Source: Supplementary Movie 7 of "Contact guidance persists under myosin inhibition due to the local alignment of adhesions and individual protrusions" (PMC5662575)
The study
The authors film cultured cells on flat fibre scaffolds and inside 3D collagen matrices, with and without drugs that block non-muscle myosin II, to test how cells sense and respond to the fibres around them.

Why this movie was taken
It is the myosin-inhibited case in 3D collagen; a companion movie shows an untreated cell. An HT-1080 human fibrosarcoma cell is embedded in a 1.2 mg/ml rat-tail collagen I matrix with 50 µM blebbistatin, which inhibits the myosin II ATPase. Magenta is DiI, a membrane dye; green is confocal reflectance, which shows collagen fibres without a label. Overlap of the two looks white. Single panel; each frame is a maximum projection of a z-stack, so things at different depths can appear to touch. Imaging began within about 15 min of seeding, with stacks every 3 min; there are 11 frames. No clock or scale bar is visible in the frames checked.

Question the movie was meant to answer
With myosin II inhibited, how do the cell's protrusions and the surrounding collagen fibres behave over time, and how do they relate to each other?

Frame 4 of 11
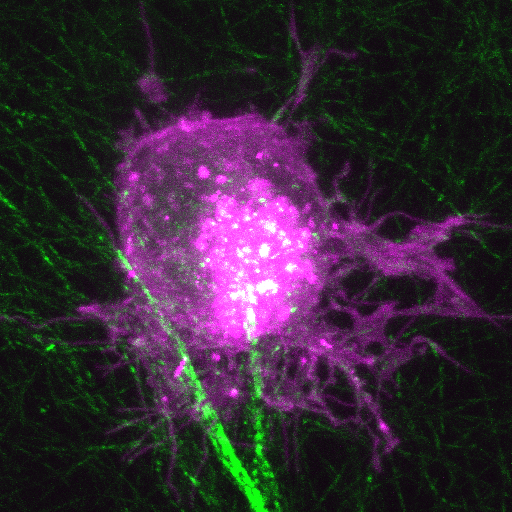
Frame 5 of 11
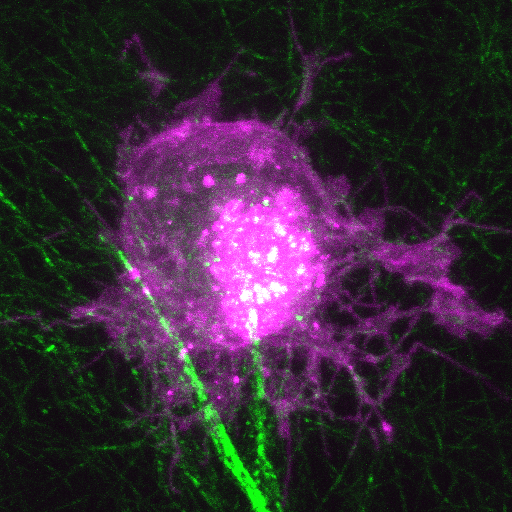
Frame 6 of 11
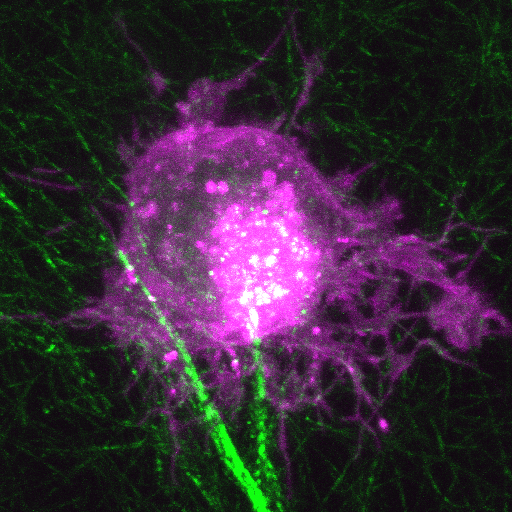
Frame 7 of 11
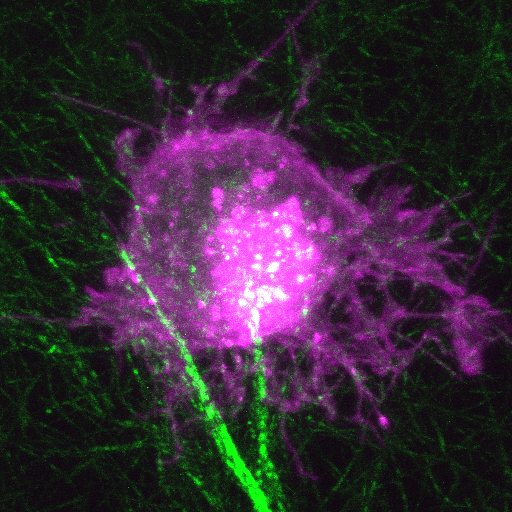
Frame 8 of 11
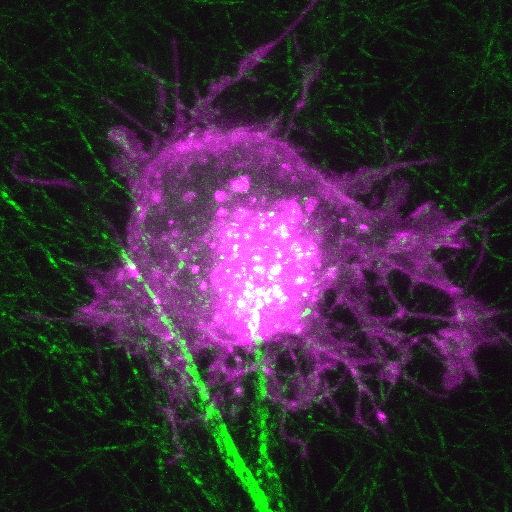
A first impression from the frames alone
Holes in the thin arm sheets open, round up and refill, like dewetting apertures. Seen: smooth-edged gaps appear in the arm, enlarge, partly refill at frame 9, then enlarge again, ending as large loops bordered by thin strands in frames 10-11. Known: in endothelial cells with low Rho-driven contractility, transcellular apertures open by a membrane-tension process likened to dewetting and close through actin-driven membrane waves. Inference: low myosin II activity may let this cell's sheets become thin enough to perforate, making the lattice a physical instability rather than only spikes with sheet lost between them. Gaps may instead form by branches meeting, or where sheet divides around fibres.

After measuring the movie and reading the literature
Three large web gaps trace to outside space
In one myosin-inhibited cell, the three large gaps that remain in its arm trace back to space that already lay outside the cell and was later ringed by strands, so they are poor evidence for holes bursting through a thin sheet, although some of the many smaller gaps could be.

The tests that would settle the matter are missing: no z-stack, actin label, tension change or fast imaging is available, and only one treated cell in 3D collagen can be examined. What follows concerns three large gaps in that cell.

Gaps in the arm are real and do shrink and reopen. Their area falls from 1,711 px at frame 8 to 1,098 at frame 9 and reaches 2,001 at frame 11. They do not round up: the far-end loop's circularity is 0.61, 0.67, 0.68, 0.52, and the other two end at 0.46 and 0.31.

A hole through a sheet must begin where there was cell. Traced backwards at 12 thresholds, the three large loops instead reach space outside the cell in 12, 11 and 9 settings. In four of the 11, overlap is only 32-39%; two of the remaining settings for the third loop end in dim cell. The same trace mistook artificial perforations for outside space in 26 of 320 trials, so the pattern is unlikely to be a tracing error.

How the outside space became ringed is less clear. In projection, one loop of three is seen closing between frames 7 and 8. The authors' single slice at 27 minutes, the same time as frame 8, counts against true contact: in that plane the process does not reach the lobe. Contact at another depth and simple overlap both remain. For a second loop the slices help: separate lobes at 12 minutes, strands ringing the space in one plane by 24-27 minutes.

Late growth includes genuine loss of sheet: 65% of the far-end loop at frame 11 was cell at frame 10. Ordinary withdrawal would explain that, but was not tested.

Small gaps are undecided. Between 14% and 30% of births, depending on threshold, lie wholly within cell, and 2-15 arm-side cases survive a movement allowance. Most of seven inspected look like meshes subdivided by moving strands, but this is judgement by eye.

One blebbistatin cell on a flat scaffold and one untreated cell in collagen show few gaps. These cannot separate drug from matrix or cell-to-cell variation.

The paper shows the arm and describes protrusions splitting along fibres, without discussing gaps. Endothelial apertures share low contractility and refilling, not this ancestry. Dewetting is therefore unsupported for the three large loops, and the pattern is largely already in print.

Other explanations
1. Dewetting-like perforation. As origin of the three large loops: about 7%. As origin of at least one small gap: about 30%. For: 14-30% of gap births are wholly within cell mask; with 6-px tolerance arm-side cell-born calls remain 2, 10, 15 and 7 at d=8, 12, 17, 25; a stricter bright-to-dark test still gives 7-21 candidates. Against: of the seven pictured most looked like older meshes cut by moving strands, an unblinded judgement; the largest (y398, x339, f2) already had slits at f1; no rounding of the large loops; almost no gaps in one blebbistatin cell on a flat scaffold.
2. Overlap of depths in the projection: about 35% as a contributor, highest for loop A. The authors state that two protrusions came from another z-plane.
3. Sheet splitting around collagen: about 30% as a contributor. Fibre segments lie in C (mean green 22-28) but A has little signal (16.9-19.8); reflectance can miss steep fibres.
4. Drift or display artefact as main cause: under 5%; lateral drift and background checked, axial not.

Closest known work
Nearest: PMC5662575 (source, opened in passages and figures): same cell and same loops, described as protrusions splitting along fibres. What is left as new is only the gap ancestry and area measurements.
PMC5490010 (opened, passages): endothelial transcellular apertures open after actomyosin relaxation and reseal by lamellipodia-like projections. Shared: low contractility, gaps that partly refill. Different: they nucleate through a spread cell; the three loops here trace to outside space.
PMC8185649 (opened, passages): WAVE complex at saddle-curved aperture edges; bears only on refilling.
PMC5614560 (opened, passages): thin interleaving sheets in collagen, not easily identified in 2D projections; supports caution.
PMC10959525 (abstract only): tension and bending rigidity in aperture nucleation.

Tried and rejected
Single-threshold counts: births vary strongly, so ancestry was run at 12 settings. Zero-tolerance births: inflated by strand motion, but many survived 6 px, so small gaps are left undecided. Bright-to-dark test: 7-21 candidates, not a clean count. Tip gap at f6: found only at d=25 (52 px), 1 px from previous exterior, dropped at 3-px tolerance. Earlier reading that loop A closes by protrusions truly meeting: withdrawn after the 27-min slice. A statement that gaps in general mostly form by closure: withdrawn; exterior births are 47 of 81 summed over four non-independent thresholds. Cross-movie area fractions are not treated as rates because backgrounds differ (16, 11, 0).

